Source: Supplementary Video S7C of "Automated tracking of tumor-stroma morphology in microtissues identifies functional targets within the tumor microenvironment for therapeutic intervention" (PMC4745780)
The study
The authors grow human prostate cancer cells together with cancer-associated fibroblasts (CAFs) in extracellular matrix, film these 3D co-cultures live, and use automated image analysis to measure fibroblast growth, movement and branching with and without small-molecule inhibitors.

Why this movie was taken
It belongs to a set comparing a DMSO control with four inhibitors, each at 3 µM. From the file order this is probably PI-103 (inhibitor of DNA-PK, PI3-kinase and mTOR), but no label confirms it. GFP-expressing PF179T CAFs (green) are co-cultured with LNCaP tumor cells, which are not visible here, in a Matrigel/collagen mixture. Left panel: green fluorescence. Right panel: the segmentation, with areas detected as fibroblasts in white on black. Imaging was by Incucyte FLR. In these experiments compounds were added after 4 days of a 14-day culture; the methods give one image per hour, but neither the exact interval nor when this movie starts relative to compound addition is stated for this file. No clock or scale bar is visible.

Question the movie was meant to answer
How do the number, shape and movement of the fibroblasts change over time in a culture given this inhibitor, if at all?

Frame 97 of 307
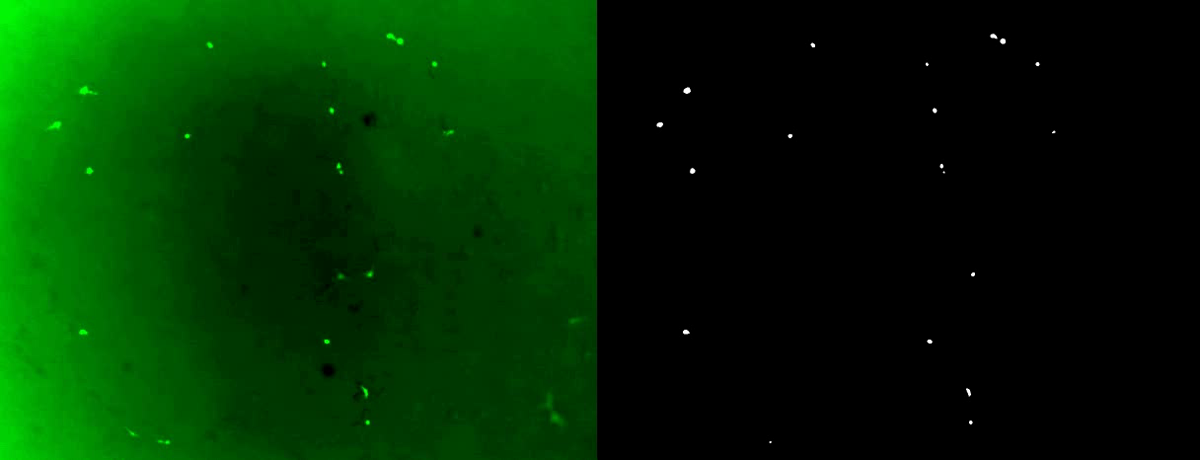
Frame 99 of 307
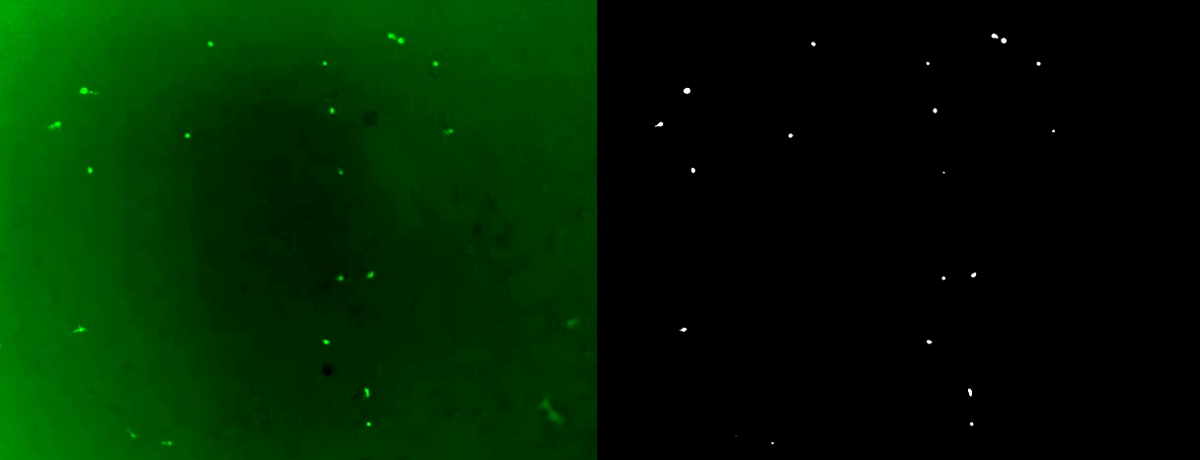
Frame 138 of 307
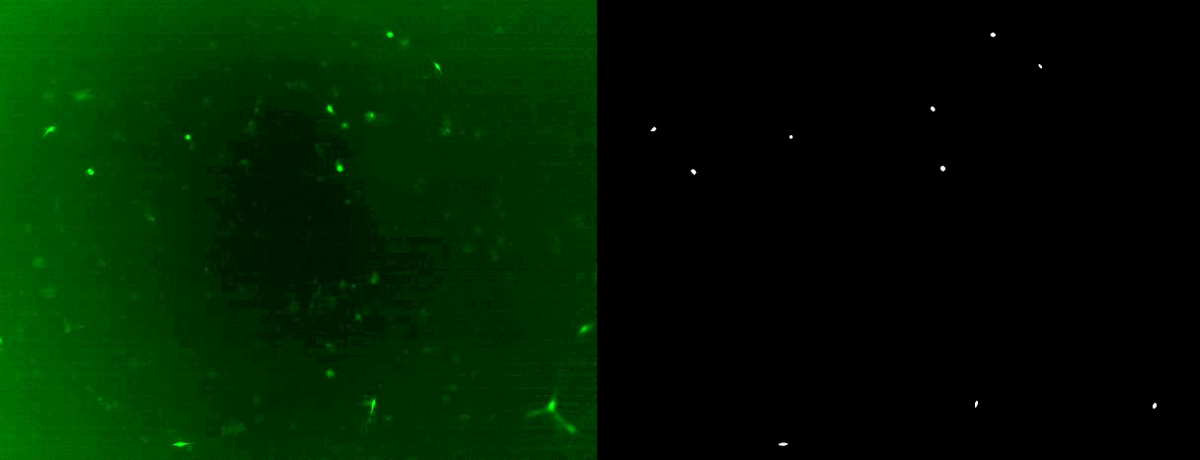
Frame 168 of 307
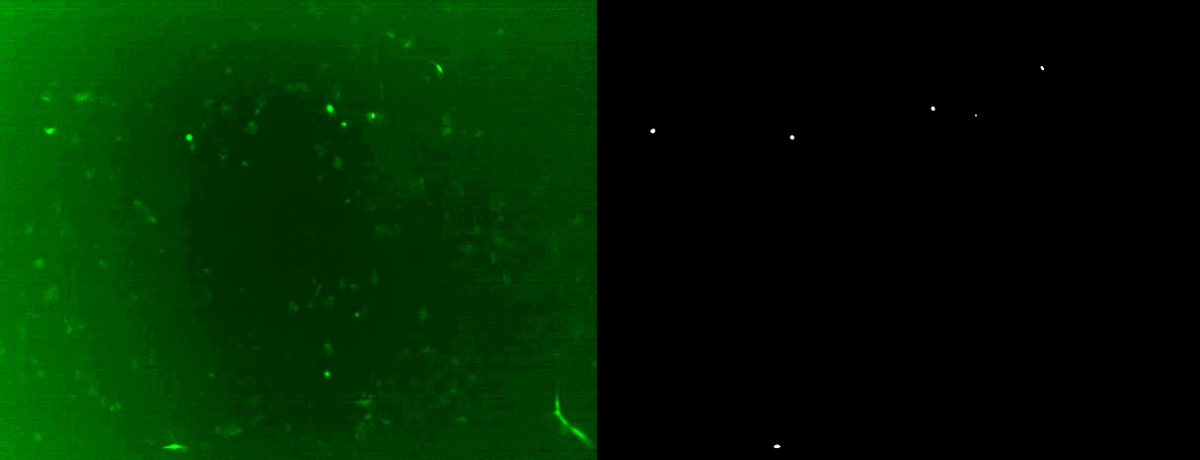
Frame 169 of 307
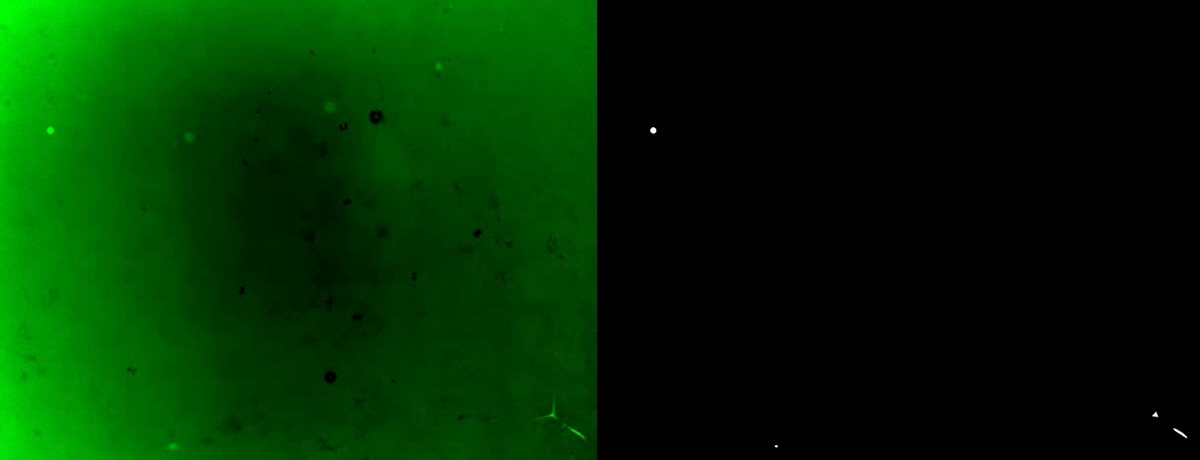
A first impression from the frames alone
Unlabelled bodies gain fluorescence after the frame-97 medium change, invert at every feeding, and seem to stop enlarging. In the frames: the two central bodies are not bright while the background is low (frames 25-96). They are dark at frame 97, bright in place by about frames 114-132, dark at 169 and 272-273, and bright again between. A small lower-left body also inverts (dark 169, bright 182-263, dark 272, bright again later). At frame 4 only small specks are dark, so the bodies may have grown before frame 97 and then stalled. Inference: these could be LNCaP clusters that exclude fresh medium, then take up a fluorescent medium component or compound and stop growing when dosed. If so, the GFP channel also carries unplanned information about the tumor cells. The background says LNCaP is not visible here.

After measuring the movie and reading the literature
Unlabelled bodies look dark after feeding, bright later
In these green-channel films many small unlabelled bodies, probably tumor clusters plus some debris, look dark just after fresh medium is added and bright hours later; this also happens in the probable untreated well, so it needs no drug, and the three bodies measured under the probable PI-103 treatment do not enlarge.

What cannot be tested comes first. This file has no phase or red channel, no cell-free or compound-only well, and a display gain that changes from frame to frame. Identity, fluorophore and any true rise in brightness are therefore inference. Only the sign of local contrast is firm.

That sign does reverse. In the main movie, 18 of 29 bodies that are dark just after the frame-169 feeding, and 15 of 21 after frame 267, are bright both before and after; random sites are bright 6-9% of the time per window. The upper and lower central bodies are the clearest cases. But 'at every feeding' is too strong: at frame 97 none of 14 dark bodies was bright beforehand, and 6 of 14 became bright later.

It is not specific to this treatment. In the probable DMSO film 9 of 16 bodies reverse at frame 267, and in the two probable FAK-inhibitor films 23 of 30 and 19 of 31. Support is weak at frame 169 (2 of 9 in probable DMSO, 4 of 25, 6 of 35) and the probable FH-535 film has too few bodies. In the probable DMSO film they are large, irregular and growing, like LNCaP organoids. The simplest reading is fresh fluorescent medium that bodies exclude or scatter, followed by fading until weak autofluorescence shows. The paper states regular medium changes and treats autofluorescence as noise, and its overlays show green speckle on DMSO organoids. A fluorescent drug is not needed.

The three bodies measured do not enlarge: about 11-14, 11-13 and 7-9 px across frames 97 to 267. Growth loss under PI-103 is already plotted in Figs 6A, 6C and 7A and visible in S9 and S11. Fig. 7A shows tumor area falling, a mild mismatch with bodies that hold their size.

The claim that the two discs grew before frame 97 is not supported. Their sites are blank at frames 10-96, then hold full-size discs at 97. If imaging was hourly from the start, that is day 4, when compounds were added. They may be debris, droplets or dead cells brought by the medium, or clusters too faint to see before. Some bright dots elsewhere could be CAF remnants, which Fig. S11 shows in PI-103 wells without LNCaP.

What is left is modest: dye exclusion is known (PMC5989133, opened) and so is autofluorescence; here they seem to alternate with feeding, so this GFP channel carries some unplanned information on cells the legend calls not visible.

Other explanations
1. The named discs are debris, a droplet, or a dead cell or clump that arrived with the f97 medium change. For: round, sharp, lens-like bright centre at f98/172, blank site at f10-96, full size at once. Against: they keep their place and drift with the gel for 210 frames, and many other bodies behave alike. About 40% for the discs, about 15% for the population.

2. Uptake of a fluorescent compound (first reader). For: in the main movie brightness appears only after f97 (0/14 before, 6/14 after). Against: the probable DMSO film has the same order (1/16 before and after, 9/16 after). Not needed; an added part cannot be excluded. About 10%.

3. Autofluorescence rising as cells die or grow. For: Fig. S9A Draq7 and shrunken LNCaP under PI-103. Against: gain is uncalibrated, and loss of bright CAFs could itself raise the gain. About 30% as a contributor.

4. CAF remnants rather than LNCaP. For: Fig. S11 shows small green dots in PF179T-only wells with PI-103, so some of the bright dots in this movie could be dying CAFs. Against: the three measured sites were not green before f97. About 10% for the population.

5. Pure display or filter artefact. Against: gain and offset cannot reverse local sign. Under 5%.

6. Gas bubbles. Against: bright for tens of frames and stable. Under 5%.

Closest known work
PMC4745780 (source; passages and figures opened): same experiment; reports growth loss and treats autofluorescence and background as noise; the sign change is not described in what I read. Nearest outside paper, PMC5989133 (passages opened): fluorescence exclusion, cells dark in fluorescent medium; differs in using added FITC-dextran, a chamber of fixed height and red blood cells, with no later bright phase. PMC3528736 (passages opened): medium riboflavin lowers GFP photostability; no background decay or dark cells in the passages seen, so only a lead for the fluorophore. PMC8070804 (search abstract only): autofluorescence imaging of drug response in tumor organoids; no dark phase. Left as new: only that the two known effects alternate with feeding in one GFP time-lapse and show tumor bodies said to be invisible.

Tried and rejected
Absolute intensity with CAFs as standard: CAFs saturate or die. Maximum-search contrast test: inflated by CAF halos in s010, replaced by fixed-position counts with drift matching; some alignments there are weak (correlation 0.22-0.35 for the f267 windows of the main movie and s011), which would lower counts. Automatic diameters of all dark bodies: at f4 they pick up texture (median 13-18.6 px in every arm); the f97/169/267 medians, 11.2/8.7/8.8 main against 10.9/14.5/19.0 probable DMSO, are indicative only, and s011 (9.2 then 17.1 px, 9 bodies at f267) and the 90th percentiles do not order cleanly by treatment. Whole-frame phase correlation failed at f267. No speck or disc at f4 at the drift-corrected upper site. A check gave no output and a check crashed; rerun as checks.

